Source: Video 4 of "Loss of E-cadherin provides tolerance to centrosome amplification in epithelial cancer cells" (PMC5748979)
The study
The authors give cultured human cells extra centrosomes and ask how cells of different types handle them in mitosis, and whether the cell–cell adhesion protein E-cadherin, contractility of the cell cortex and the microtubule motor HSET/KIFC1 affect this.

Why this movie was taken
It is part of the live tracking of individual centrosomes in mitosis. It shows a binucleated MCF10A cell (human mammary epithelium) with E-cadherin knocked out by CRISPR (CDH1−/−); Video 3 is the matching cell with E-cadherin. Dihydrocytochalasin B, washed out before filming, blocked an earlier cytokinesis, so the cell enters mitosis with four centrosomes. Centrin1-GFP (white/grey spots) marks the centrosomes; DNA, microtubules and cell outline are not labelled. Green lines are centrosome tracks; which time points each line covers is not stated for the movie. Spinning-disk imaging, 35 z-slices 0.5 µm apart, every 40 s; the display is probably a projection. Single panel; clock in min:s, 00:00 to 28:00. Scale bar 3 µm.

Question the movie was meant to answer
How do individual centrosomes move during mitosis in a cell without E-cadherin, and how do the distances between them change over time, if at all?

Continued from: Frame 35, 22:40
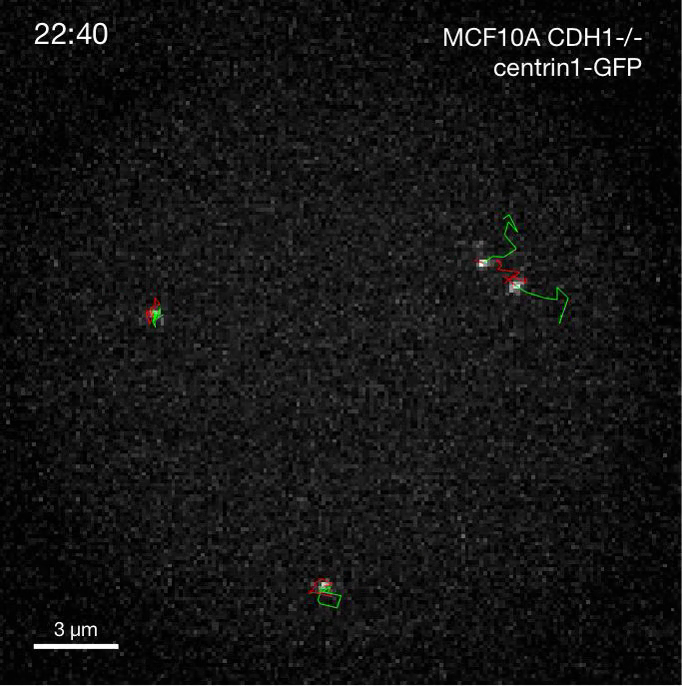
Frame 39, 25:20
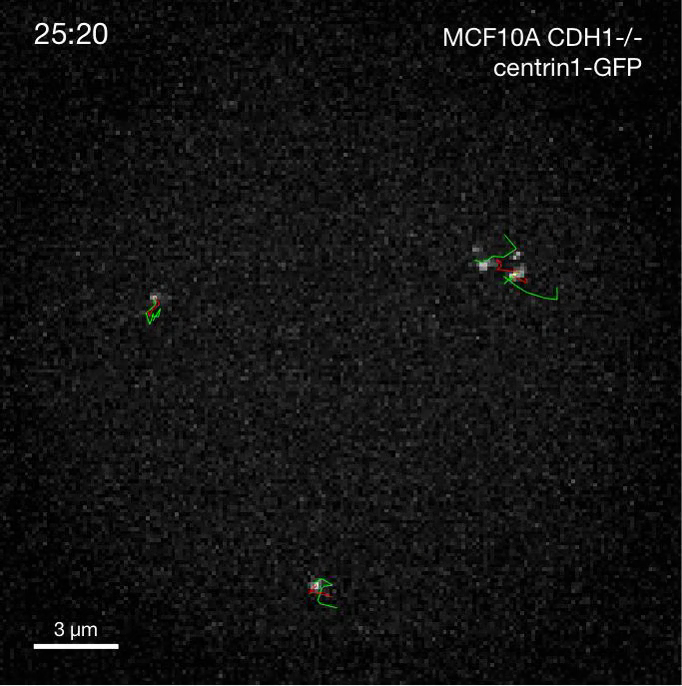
The upper and right-hand centrosomes finish closing and now hold a short, fairly steady separation, moving as a unit even when their direction changes. By 23:20 right advances about 0.55 µm and upper about 0.3 µm inward, cutting their spacing from about 1.5 to 1.15 µm. It then stays near 1.1–1.2 µm while both pause, shift together slightly, and finally step about 0.3–0.5 µm back outward. This shared reversal strengthens the case for coupling, probably through microtubules crosslinked by HSET or dynein; the plateau may mean that sliding has reached a balance, or that the centrosomes' surrounding material keeps them apart. The common inward pull I proposed was not sustained.

The right-hand centrosome's faint centrin1 partner is visible again by 25:20, so it had not been lost. Left dips, then moves about 0.9 µm toward the upper one's side, while lower only wavers. Both remain more than 11 µm from each other and the pair, so the cell still has three centrosome groups.

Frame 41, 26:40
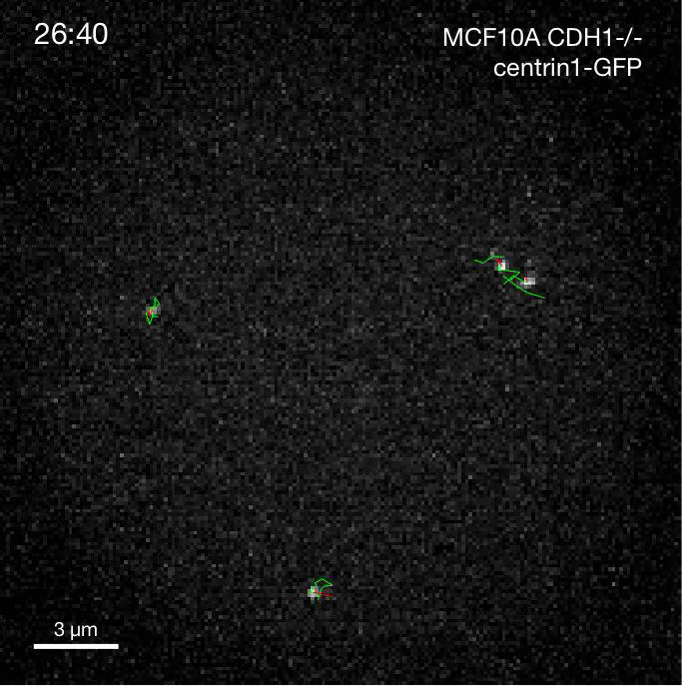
The upper and right-hand centrosomes retreat outward together without coming apart, so the link between them seems to withstand the force moving them. Upper shifts about 0.65 µm and right about 0.5 µm away from the left centrosome, mostly in the first 40 seconds. Their spacing stays near 1.1 µm, as it has since 23:20, and faint centrin1 partners remain beside both at 26:40.

Holding this distance through inward, paused and outward phases is good evidence of coupling, probably by microtubules crosslinked by HSET or dynein. The outward force may come from cortical dynein pulling on the pair's astral microtubules, or from pushing within the unlabelled spindle.

Left wavers, then slips back about 0.4 µm toward lower, which hardly moves. Left–upper widens from about 11.7 to 12.5 µm, while left–lower stays near 11.5 µm. The array is therefore not expanding evenly, as it might if all poles were being driven apart, and the cell keeps three centrosome groups.

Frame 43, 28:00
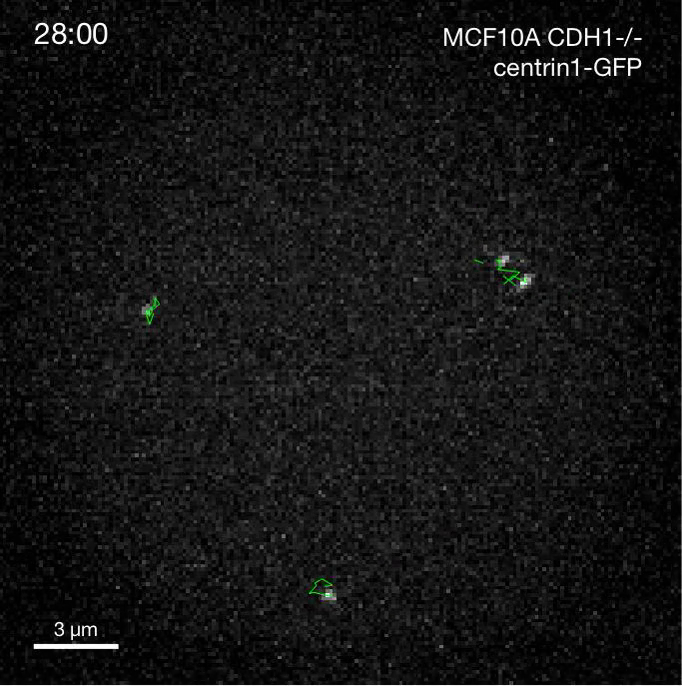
The upper and right-hand centrosomes end the movie as a stable pair, while left and lower remain separate. The pair's spacing wobbles by about 0.1 µm around 1.1 µm, so it has held for nearly five minutes since 23:20, although the two centrin1 signals never merge. Probably HSET or dynein keeps their microtubules crosslinked, with pericentriolar material limiting closer contact. Lower jumps about 0.55 µm away from left in the first 40 seconds and then stops, widening that gap from about 11.5 to 11.9 µm. Left only jitters, so a local, transient tug on lower fits best.

Overall, one pair first separated from about 7 to 9.3 µm, then approached in uneven steps and clustered. The other centrosomes wandered without joining, leaving three groups more than 11 µm apart. This cell can therefore cluster two centrosomes without E-cadherin, but had not reached two poles by 28:00. Whether division would be tripolar is unseen, and this cell alone cannot show what E-cadherin loss changed.

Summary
This mammary epithelial cell enters the movie with four centrosomes, each able to nucleate microtubules and organise a spindle pole. At 00:00 centrin1-GFP marks four separate centrosomes, 7–16 µm apart in projection. They first move in small, uneven steps with reversals, as expected if each feels its own changing balance of motor and cortical forces. The upper and right-hand centrosomes drift apart to about 9.4 µm by 06:00, and all four shift in the same sense around the cell by 08:00. The upper–right pair then closes to 5.4 µm at 15:20, 1.8 µm at 22:00 and about 1.2 µm at 23:20. It holds near 1.1–1.3 µm while moving inward, pausing and moving outward, so the two are probably linked, perhaps by HSET or dynein crosslinking their microtubules. Left and lower never join, so the cell ends at 28:00 with three centrosome groups. Motors, spindle and division are not shown.

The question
The movie answers this clearly for centrosome movement in this one cell, within the limits of projection. Centrosomes move individually and irregularly, typically about 0.4 µm and rarely more than 1 µm per 40 s, and distances do not all shrink together. Upper–right first widens (6.8 to 9.4 µm by 06:00), then falls to about 1.1 µm (08:00, 15:20, 22:00, 28:00). Meanwhile right–lower dips from about 10 to 9 µm, then grows to about 13–14 µm, and left–lower stays within about 11–13 µm. Clustering is therefore local and incomplete: one pair forms without E-cadherin, but not two poles. In the matching cell with E-cadherin (Video 3), centrosomes range farther over the first 28 min (median net displacement in 5:20 about 1.9 against 1.2 µm here), yet that cell also ends, at 68 min, with one close pair and two single centrosomes. The difference fits reports that E-cadherin-expressing epithelial cells have low cortical contractility and cluster poorly (PMC8774008), but two cells cannot establish what E-cadherin loss changes. Forces and division outcome are also unseen.

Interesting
1. The pair stops at about 1.1 µm from 23:20 to 28:00. Pericentriolar material or balanced sliding may limit closer contact; the plateau is clear in projection, its cause a guess. Closeness alone does not commit a pair: in Video 3 two centrosomes come within about 1.3 µm near 28–29 min, then separate to about 7 µm by 36:40. Nor is 1.1 µm a fixed contact distance, since Video 3's later pair sits about 1.5–2.5 µm apart. Test: measure 3D spacing with labelled pericentrin, and inhibit HSET after pairing.

2. Whether the pair attracts more strongly when near is unresolved. Closing averages about 0.36 µm/min from 06:00 to 14:00 and 0.57 from 14:00 to 23:20, once the gap is below about 6.6 µm. That hints at microtubule sliding taking hold at shorter range, but reversals are large and a change this size could arise from jitter. Moreover, the same pair started 6.8 µm apart and separated. Confidence is low, with one pair. Test: label microtubules, align many pairs by distance, and compare HSET depletion with loss of cortical dynein.

3. At 28:00 the three groups form a nearly equilateral triangle, with sides of about 12–13 µm. Poles held apart within a tripolar spindle could resist further clustering. The geometry is clear, the interpretation moderate to weak. Test: label DNA and microtubules, follow cells through anaphase, and cut the spindle between groups with a laser.

